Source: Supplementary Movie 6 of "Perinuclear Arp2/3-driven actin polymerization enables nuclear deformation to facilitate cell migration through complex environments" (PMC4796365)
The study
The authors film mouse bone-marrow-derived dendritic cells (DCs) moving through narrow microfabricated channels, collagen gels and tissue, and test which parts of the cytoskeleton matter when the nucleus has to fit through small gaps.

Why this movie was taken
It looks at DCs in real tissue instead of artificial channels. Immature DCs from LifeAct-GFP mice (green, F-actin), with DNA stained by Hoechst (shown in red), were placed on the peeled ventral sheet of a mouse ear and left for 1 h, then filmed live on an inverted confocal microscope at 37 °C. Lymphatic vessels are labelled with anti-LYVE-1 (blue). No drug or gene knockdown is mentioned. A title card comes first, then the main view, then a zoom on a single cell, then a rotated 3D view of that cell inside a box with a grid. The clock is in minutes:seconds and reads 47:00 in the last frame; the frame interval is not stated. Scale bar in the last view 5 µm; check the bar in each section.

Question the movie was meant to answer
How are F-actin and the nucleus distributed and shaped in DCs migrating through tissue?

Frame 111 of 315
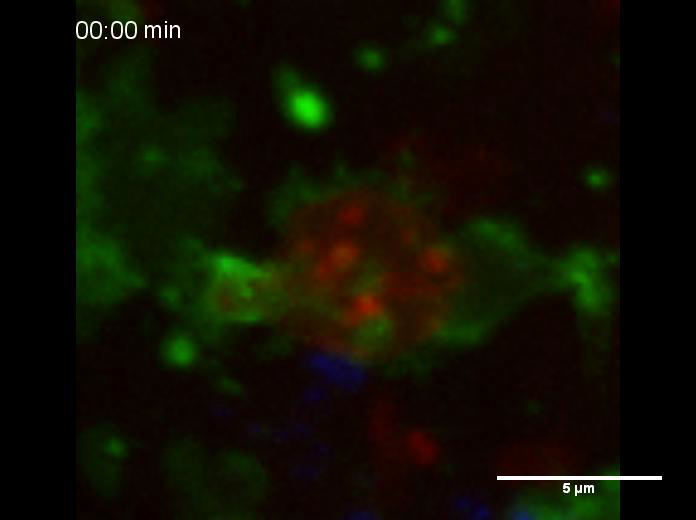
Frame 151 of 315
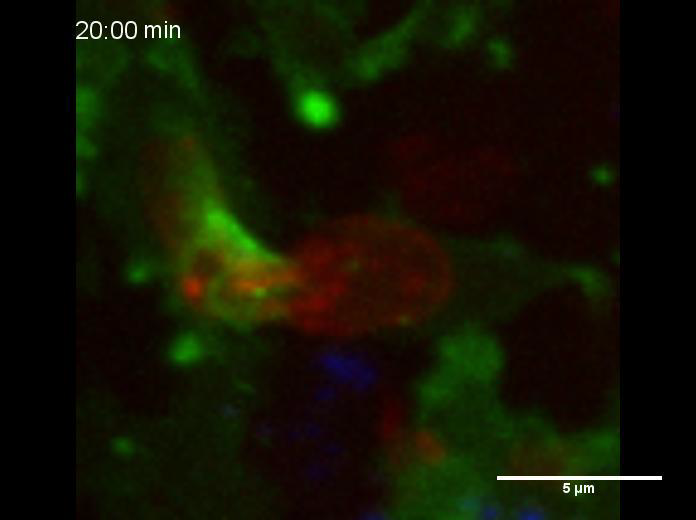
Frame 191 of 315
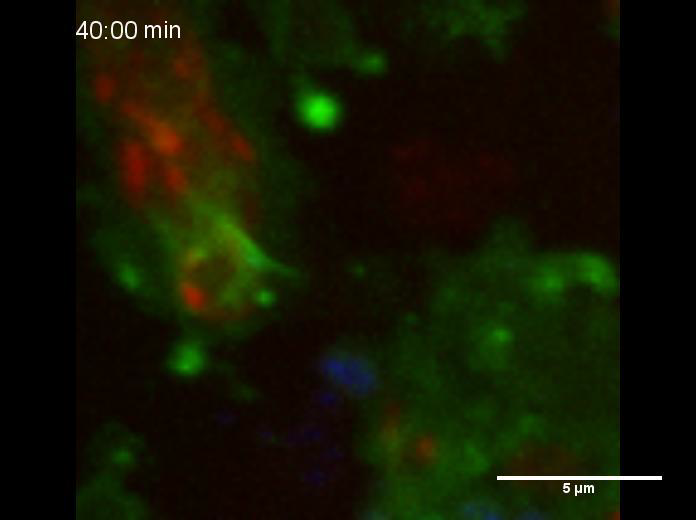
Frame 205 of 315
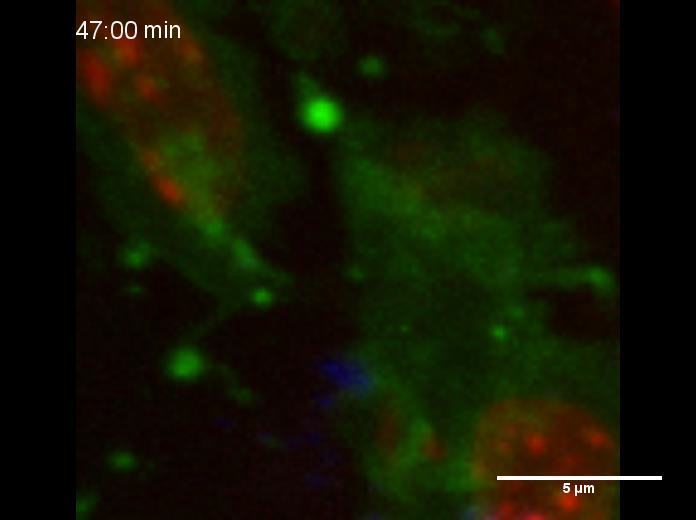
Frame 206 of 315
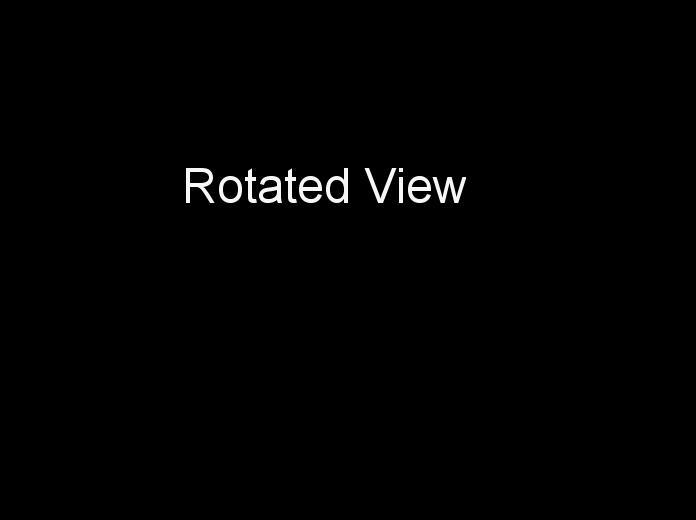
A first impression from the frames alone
The neck actin is an early, one-sided, streaked band at the concave bend, lasting until the last DNA clears. Seen: LifeAct is already strongest on one flank at 00:00, lengthens along the inner bend as DNA enters, looks streaked along the path (for example 252-261), becomes more enclosing at about 34:00-39:00, then shrinks to a wedge and tail patches. Established knowledge: concave, unsupported cell edges often carry contractile actin arcs, and DCs in narrow channels build Arp2/3-dependent actin around the nucleus. Inference: the band could be a tension arc that bends and pulls the nucleus round a corner, rather than a ring squeezing it or a branched network pushing on it. These models predict different filament order and myosin content.

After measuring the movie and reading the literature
One-sided actin wedge where a nucleus turns
In one filmed immune cell squeezing its nucleus round a bend in mouse ear tissue, actin gathered mainly along the inner side of the bend and stayed there for over half an hour while the DNA slid past; why it sits there was not tested.


The tests that would separate a pulling cable from a pushing network cannot be run here: myosin, Arp2/3 and collagen were not labelled in the ear, nothing was cut, and there is no raw stack. What can be said is where the actin sits, in one well-measured cell.

A dendritic cell pulls its nucleus through a narrow, bent neck. LifeAct is brighter on the inside of the bend in 90.5% of 95 frames with an edge-following line and 92.6% with fixed boxes. The boxes disagree in the first five minutes (0.87), before the band has grown into them. The rotated view shows the same bias at 12 of 12 times, so it is not simply a ring in projection. The band lengthens from 1.7 to over 3 µm, then holds its place from about 12 to 40 minutes while the DNA share behind the neck falls from 65% to 1%. Actin peaks 13 minutes before DNA and fades 6 minutes after it. Near 34 minutes actin also outlines DNA lobes. The streaks are weak and below what the picture resolves.

DNA is weighted to the opposite side, partly perhaps because the inner box touches the cell edge. A second bent nucleus agrees clearly in three frames, and by fit in 8 of 12; in the other four its fitted bend has flipped while the bright side stayed put. A thin, straighter nucleus shows no obvious band by eye. Movie 3's straight channel is symmetric in its one cell, whereas the paper's Fig 3i is one-sided without any bend. So the bend may not be the cause.

Against a cable: in straight channels myosin IIA is low in DNA-filled necks in 6 of 7 cell-frames, from about 3-4 cells, and the paper finds this actin survives blebbistatin in 19 of 21 cells and needs Arp2/3. None of that was in tissue. A taut arc would also pull towards the void, away from the nucleus (inference).

The best explanation, at about 55%, is the known confinement-induced network assembled mostly against an unseen obstacle at the inner corner. A chance position of a central pool or folded cortex, a tension arc and a ring remain open. The source paper reports the accumulation, not its side, in tissue. The nearest other paper opened, PMC12307229, describes an outward-pushing central pool ahead of the nucleus. What is left as new is a sidedness seen over time in one cell and partly in another. Labelled collagen and a resliced stack are the first test.

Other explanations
1. Contractile tension arc (first reader), about 15%. Untested in tissue.
 - For: smooth concave outline, elongation along the edge, weak axial texture, briefly flatter edge near 20 min.
 - Against: in Movie 11 myosin IIA in DNA-filled necks is 0.11-0.29 of body in 6 of 7 cell-frames. These come from about 3-4 cells, as three frames are probably the same stalled cell. The seventh reads 1.12 with equal red and green, probably a lane border. LifeAct in Movie 3 (1 cell, 4 frames) reads 1.7-2.4. Blebbistatin leaves the actin in 19 of 21 cells. All of this is in straight channels with no unsupported edge, so it does not exclude an arc in tissue.
 - Inference: an arc over a void pulls towards the void, not onto the nucleus.

2. Central actin pool or folded cortex lying on one side by chance, about 17%.
 - For: such pools form in compressed DCs; the second cell has discrete spots and keeps its bright side as curvature changes.
 - Against: the published pool lies ahead of the nucleus; this band stays as the nucleus passes.

3. Closed ring seen obliquely, about 10%.
 - For: loops near 34-39 min.
 - Against: bias in two viewing angles. Cross-sections not available.

4. Display or projection artefact, about 3%. Against: bias persists in the rotated view; Hoechst bleed-through would favour the other side.

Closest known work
Nearest opened: PMC4796365 (source), same cells and the same actin around the squeezed nucleus. Left as new: a lasting inner-bend bias with DNA on the far side, measured over time in 1 cell and partly in a second.

Also opened (passages):
- PMC12307229: compressed DCs build a central actin pool that pushes outward without adhesions. Differs: pool lies between front and nucleus.
- PMC12889812 (preprint): squeezed zebrafish neutrophils build WASP-dependent central actin. Differs: no inside-of-turn bias in the passages read.
- PMC10499897: Snx33 inhibits actin at inward-curved leading edges. A counter-lead: it predicts less actin at indentations, though shown at the front.

Not opened, search abstract only:
- PMC6814785: Arp2/3 actin on the concave side of invadopodia against collagen, pushing. Same geometry, different structure and no nucleus.
- PMC3022777: concave necks and actin in Dictyostelium phagocytosis.
- PMC13689686: perinuclear actomyosin cables under tension in invasive cells; supports the tension rival in another cell type.

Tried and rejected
- Edge finder failed in some early and late rows (0.24 at 2.5 min, 0.98 at 42.5, 0.91 at 45 min); the early one caught a neighbouring cell, the late ones follow the cell leaving.
- Circle fits to the edge unstable (0.8-3.2 µm); they do not separate tension from obstacle.
- Second cell: signed curvature flips in 4 of 12 frames while the bright side stays put.
- Myosin: first measure included white lane lines, second crashed, trimmed version used, with one of seven readings still suspect.
- Streak direction rejected as evidence of filament order.
- CK666 movie viewed, not measured; no bend.
- Thin nucleus at the X-shaped crossing: no clear inner band by eye, not measured.

